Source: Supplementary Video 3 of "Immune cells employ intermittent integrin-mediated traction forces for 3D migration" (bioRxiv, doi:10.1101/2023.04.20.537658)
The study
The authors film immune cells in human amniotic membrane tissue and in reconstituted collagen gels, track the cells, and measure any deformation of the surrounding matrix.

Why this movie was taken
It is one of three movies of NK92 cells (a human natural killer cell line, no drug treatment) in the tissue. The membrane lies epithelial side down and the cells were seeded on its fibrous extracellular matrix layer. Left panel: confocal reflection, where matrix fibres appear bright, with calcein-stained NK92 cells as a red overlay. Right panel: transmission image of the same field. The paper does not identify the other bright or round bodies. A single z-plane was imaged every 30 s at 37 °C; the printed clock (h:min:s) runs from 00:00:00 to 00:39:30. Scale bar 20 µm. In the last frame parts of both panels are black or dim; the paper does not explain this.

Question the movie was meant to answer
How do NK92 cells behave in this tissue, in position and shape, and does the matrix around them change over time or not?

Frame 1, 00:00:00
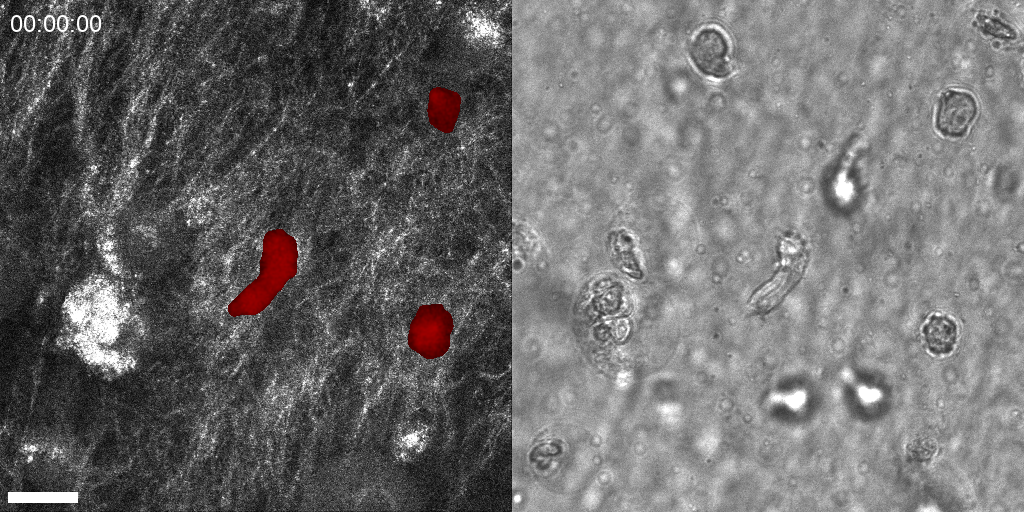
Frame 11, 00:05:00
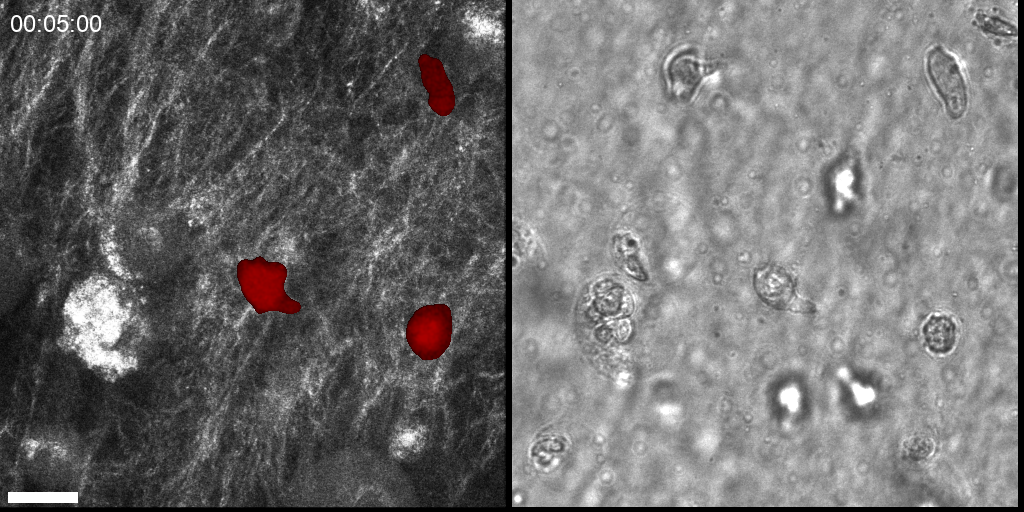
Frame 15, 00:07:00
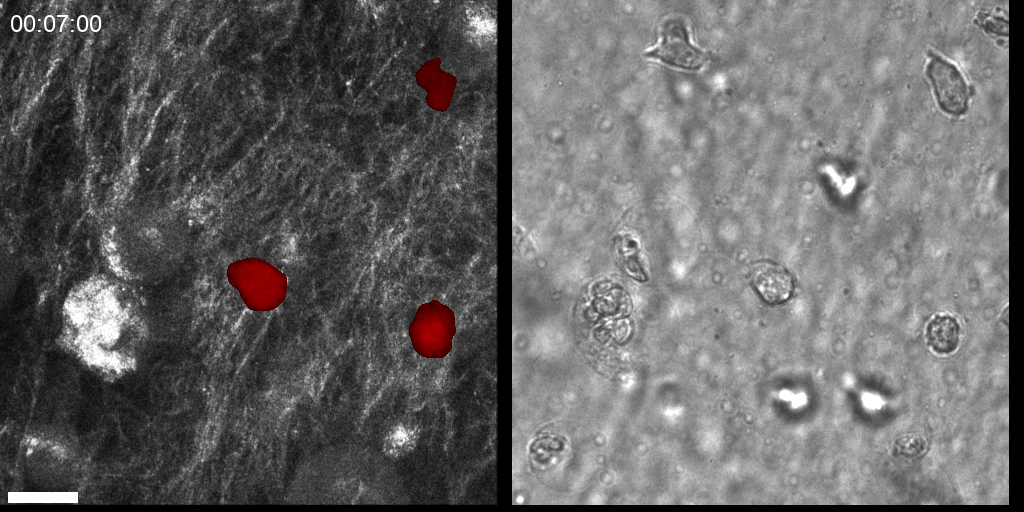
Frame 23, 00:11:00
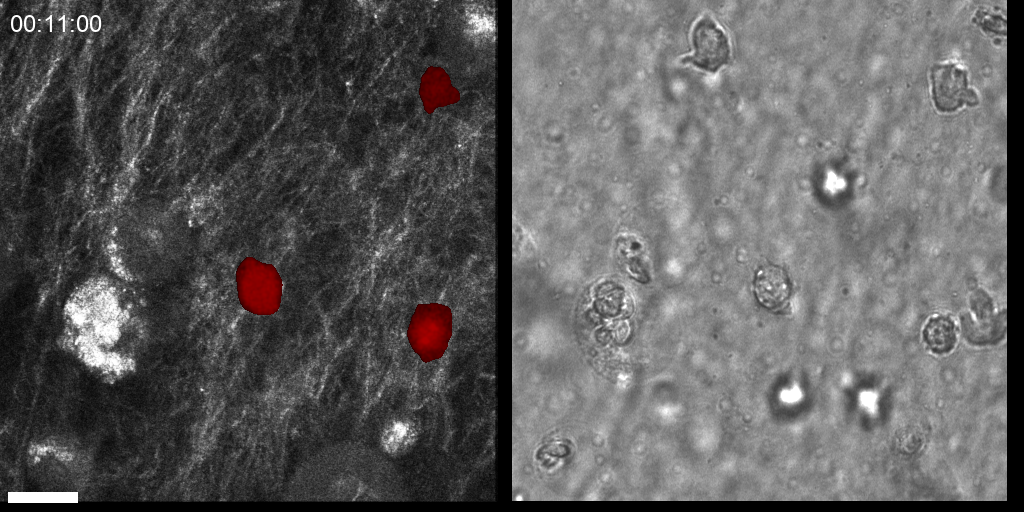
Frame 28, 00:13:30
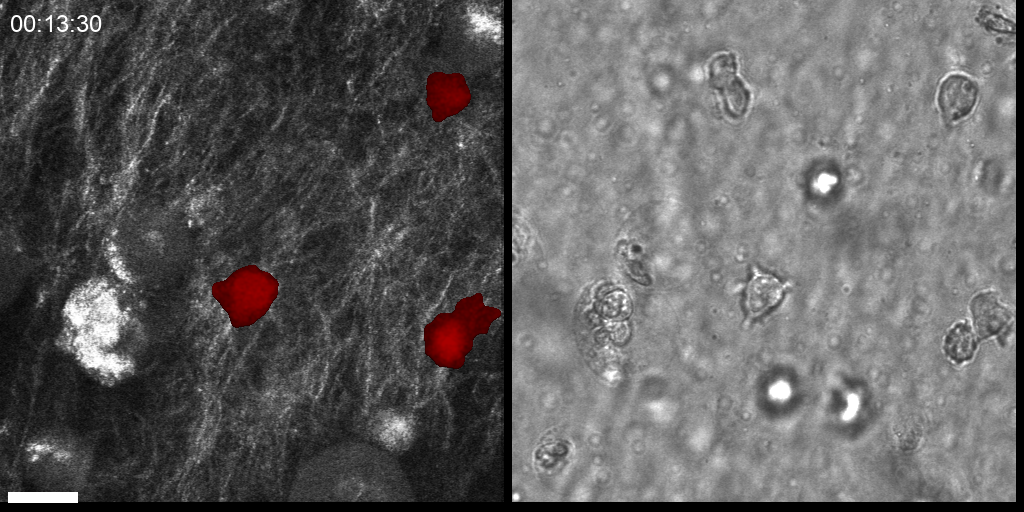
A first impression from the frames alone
NK92 cells appear to switch between pulling episodes and travel without detectable traction. Seen: the central cell draws fibres inward at 0:00-1:30, yet its later front switches, including about 9 µm in 90 s at 37:30-39:00, leave fibres unmoved. The merged pair does the opposite late on, pulling fibres by more than 1 µm while hardly travelling. Inference: traction is an intermittent state that a cell enters when stuck or when a protrusion catches a fibre, not a fixed property of the cell. Time-averaged deformation would hide this.

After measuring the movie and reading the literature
Natural killer cells pull on tissue in bursts
Natural killer cells in amniotic membrane tug on nearby fibres for a few minutes and at other times move quickly with no detectable in-plane tugging, which is what the source paper itself reports as its main result.

Natural killer cells are usually described as slipping through tissue without gripping it. The first reader noticed that here the cells sometimes drag fibres and sometimes travel past without moving them, and proposed that pulling is an intermittent state. The pixels support this description, and it is the main conclusion of the source paper.

Two tests the claim needs cannot be settled here: axial traction (one plane) and held tension (my long-baseline test was uninterpretable). What follows concerns in-plane fibre motion only.

I tracked fibre texture around masked cells; an injected shift was recovered. Pasting a cell's mask onto cell-free tissue gave a 99% null of 0.49 µm/min. Three of five scored objects show a secure pull. The clearest is the newcomer: fibres moved inward at up to 1.2 µm/min in frames 49-53, a median shift of 1.4 µm over frames 48-54, then sprang back, and the cell, slow during the pull, reached about 6 µm/min. The central cell drew fibres in at the start at up to 0.95 µm/min. The merged pair moved its nearest fibres by about 0.6 to 1 µm while hardly travelling. Three later central episodes lie within the null's maximum and do not count as secure.

Travel without pulling is seen in both scorable travelling cells. Of 18 steps faster than 4 µm/min, 13 had quiet fibres, including the named 8.9 µm in 90 s.

The interpretation goes too far on the trigger. The newcomer and the pair pulled while slow, but the central cell was faster when pulling (median 3.7 against 2.0 µm/min). Speed followed the pull in the newcomer, but not clearly in the central cell. No molecule was imaged, so mechanism is untested here.

Of four other movies, Video 1 shows a clear burst, Video 2 weak pulls and a strong release, Video 4 a modest peak, and Video 5 could not be judged.

The paper states the result outright for Supplementary Videos 1-3, plots it for an exemplary cell in the same tissue, measures it in 3D in collagen, and relates it to speed and to myosin inhibitors. The stuck-cell idea is the authors' own. The nearest other papers opened (septins and T-cell mode switching; a check, neutrophil traction) are more distant. The literature searches found nothing closer. The finding is real and measurable, but it is not new.

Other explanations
1. Out-of-plane traction in quiet spells: cannot be run on a single plane; about 0.15. The paper's example 3D contractility trace in collagen falls to near zero between bursts (Fig. 2d), which argues against it but in another matrix.
2. Held static tension missed by a rate measure: my long-baseline test (frames 61-76) was uninterpretable; the newcomer's recoil shows tension was stored. About 0.2 for parts of the quiet spells.
3. Drift, focus, noise or mask edges: drift is slow (up to about 3 px in 40 min), brightness falls from 73 to 50. Under 0.05 for the newcomer; about 0.15 for the opening central event; likely (about 0.5) for the three weak later central episodes.
4. Cell body pushing fibres aside: unlikely for the newcomer, whose fibres moved towards it and then back.
5. A neighbour's pull: the probable reason for events at the top-right and round cells after frame 49.

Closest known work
Source preprint 10.1101/2023.04.20.537658 (opened by passages): same movie, same conclusion, stronger 3D evidence; nothing substantial is left as new. PMC10557721 (opened by passages): T cells alternate amoeboid and mesenchymal modes, integrin-dependent contact guidance after septin inhibition; no minute-scale fibre pulling in the passages read. PMC10330213 (opened by passages): neutrophil traction on gel substrates depends on activation; no migration bursts in the passages read. PMC6167950 (not opened, abstract opening only): macrophages switch mode with matrix structure.

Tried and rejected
Against or unusable: (1) same-time correlation of pull and speed disagrees between cells, 0.48 central, -0.24 newcomer. (2) Speed following pull: newcomer 0.59-0.62 at 3-4 min lag (one burst, overlapping steps), central only -0.06 to 0.17 at 1-4 min, so the paper's lag is not reproduced in the central cell. (3) Long-baseline held-tension test gave large mixed displacements (p95 3.05 µm), uninterpretable. (4) Top-right and round-cell burst scores rejected as contaminated by the newcomer; the round cell's speed rejected where masks fuse. (5) First magnitudes for Videos 1, 4, 5 used misread scale bars and were replaced. (6) A first run of the masked null failed for memory and was repeated.

